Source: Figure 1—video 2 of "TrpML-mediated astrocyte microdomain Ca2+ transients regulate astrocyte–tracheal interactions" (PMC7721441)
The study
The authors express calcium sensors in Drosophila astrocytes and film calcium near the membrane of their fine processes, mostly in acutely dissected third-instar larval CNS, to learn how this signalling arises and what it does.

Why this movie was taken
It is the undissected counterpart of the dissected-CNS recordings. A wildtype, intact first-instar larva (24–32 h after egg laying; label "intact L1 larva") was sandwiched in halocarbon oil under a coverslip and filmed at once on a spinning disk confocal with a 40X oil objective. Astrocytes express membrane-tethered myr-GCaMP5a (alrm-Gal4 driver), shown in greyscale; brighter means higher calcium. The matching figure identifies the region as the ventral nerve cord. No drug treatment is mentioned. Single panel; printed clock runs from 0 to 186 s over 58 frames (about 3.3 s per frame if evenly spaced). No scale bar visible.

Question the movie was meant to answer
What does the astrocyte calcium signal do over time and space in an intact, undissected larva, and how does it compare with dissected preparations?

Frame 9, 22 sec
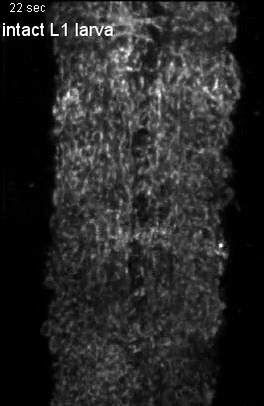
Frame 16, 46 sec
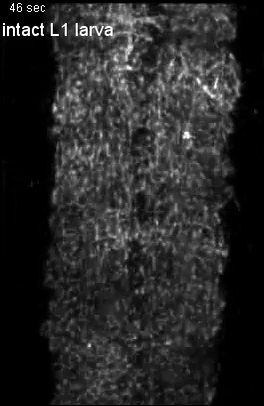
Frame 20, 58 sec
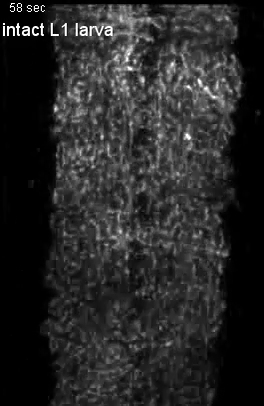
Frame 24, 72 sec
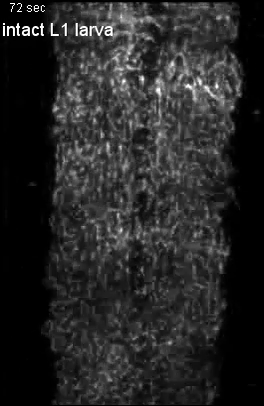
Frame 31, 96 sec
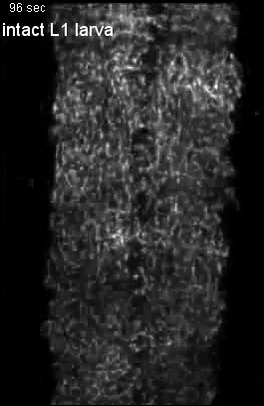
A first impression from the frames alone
One process holds raised calcium for about two minutes while adjoining stretches fire on their own schedules. Seen: the shaft is absent from the early mesh, comes on around 18-22 s and stays lit until it merges into the mesh by 146 s, fading from its outer end first. A short neighbour flares at 66-68 s and is spent by about 96 s without the shaft following. Most other sites last seconds. Inference: this may be a different signalling mode, with prolonged entry or repeated unresolved release, or a process pressed against a special partner such as a trachea, because it is unusually straight in a granular mesh. The end-first fading could mark an entry zone at the inner end.

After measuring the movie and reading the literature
One astrocyte branch stays calcium-bright about 110 seconds
In one intact young fly larva, one astrocyte branch only a few micrometres long stayed bright in a calcium sensor for about 110 seconds while a branch a few micrometres away brightened for about 38 seconds; the paper's own figures already draw long events of this kind in dissected older larvae.

What cannot be tested comes first. There is no calcium-insensitive membrane label, no tracheal label, no z-stack, no faster sampling and no second intact larva. Cause and mechanism are therefore open, and everything below rests on one site in one animal.

What is seen: a short branch in the right anterior neuropil brightens between 16 and 43 s, depending on the segment, and dims between 125 and 139 s, giving 93-117 s at half height. The flanks stay flat. It is 1 of 61 sites that brighten by more than 60%; its longest run above 35% is 105 s, and the only other site over 90 s lies at the tissue edge. A Y-shaped branch a few micrometres away begins at 55 s, jumps at 65 s and lasts 38 s.

Several measurements go against the first reading. The branch is about 3.6 um long, not long. Its ends are dimly present from the start. The fade does not begin at the outer end: stub and middle fall first, inner and outer ends together, which removes the argument for an inner entry zone. Other sites do not mostly last seconds: the median longest run is 33 s and 9 of 61 reach 60 s, though drift and edges inflate this. Segments are loosely timed, the middle fluctuates more than most mesh, stub and middle dip as the neighbour flares, and levels correlate modestly with the neighbour. So independence holds for schedule, not fully for level.

Focus drift is unlikely: at switch-off no pixel elsewhere fell as much and 0.02% rose as much, although the mesh changes slowly over the whole movie. Sparse bursts are unlikely: simulated 1.7 s events at 1-2 per second vary by 0.42-0.58, against 0.09-0.13 measured. A fast fused train or video smoothing remains possible.

The paper does not discuss such events in the passages read, but Figure 1A draws minute-long ones in dissected third-instar tissue. Its eight intact first-instar traces reach about 18 s, and its intact-larva counts give no durations. Other movies show 60-80 s events in 2 of 5, none clean at 90 s. Undissected second-instar work reports a 3.7 s mean.

Verdict: probably a real prolonged event at the long end of a broad, already drawn range. What is new is one intact example of about 110 s; a separate signalling mode is not shown.

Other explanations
(a) Bright process moving through focus, about 8%. For: mesh decorrelates slowly across the field, first-to-last block correlation 0.54-0.85; ends dimly present early. Against: no comparable pixel change elsewhere at switch-off, neighbouring mesh 0.91 or higher across it, in-plane shift under 1 px. (b) Compression, about 5% as full cause: frames 1-3 frozen and blockiness grows after frame 16, but the intensity fluctuates and spots nearby switch on and off; compression may smooth the plateau. (c) Repeated unresolved bursts, about 30%. Simulated 1.7 s events sampled at 3.27 s: the excess varies by 0.58 at 1 per s, 0.42 at 2 per s, 0.16 at 20 per s, and 0.23 for a regular 2 s train; measured 0.09 inner and 0.13 mid. Sparse trains are therefore disfavoured, a fused fast train is not. (d) Tracheal contact, about 20%: in the paper 90 of 174 filopodia met a calcium microdomain and calcium is drawn raised for tens of seconds to over 100 s around them; no label here. (e) Entry zone at the inner end, under 10%: the stub lights first and inner and outer ends fall together, which counts against it. (f) Pressure or light injury, about 5%: recovery and single-branch locality argue against. Rivals (c)-(e) are sub-explanations of a real rise and can overlap.

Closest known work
Nearest is the source paper, PMC7721441 (opened): same cell, sensor and region, minute-long branched events drawn in dissected L3. What is left as new: one event of about 110 s in one intact L1 larva, longer than the roughly 18 s maximum of the eight intact traces drawn. PMC5348542 (opened, passages): undissected second instar VNC, myrGCaMP6s, mean duration 3.69 s, n=46 events, recurrent sites; no minute-long event in the passages read. PMC5660282 (opened, passages): mouse ATP-evoked responses sorted into Single-Peak, Multi-Peak, Plateau and Long-Lasting, plateau linked to store-operated entry; evoked and another species. PMC8533159 and PMC8216559 (opened, passages): reviews; events vary in duration. PMC12148942 (abstract only): long-lasting calcium in adult fly astrocytes at whole-brain scale.

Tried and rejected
First closed-event detector missed the shaft; its counts are not used. The detector without drift control flagged drift, bleaching and the peroxide step. The closed-run map recovers the shaft but fig1-video1 stays drift-prone there, with 48 patches at 80 s or more, so no count is taken. Step test inside the plateau had too low a threshold (4 grey levels) to be informative. Outer-end-first wave: tested, rejected. 'Most other sites last seconds': tested, not supported. Earlier claim that segments rise and fall simultaneously: withdrawn. trpml dependence of long events: not answerable, the movie is very dim.

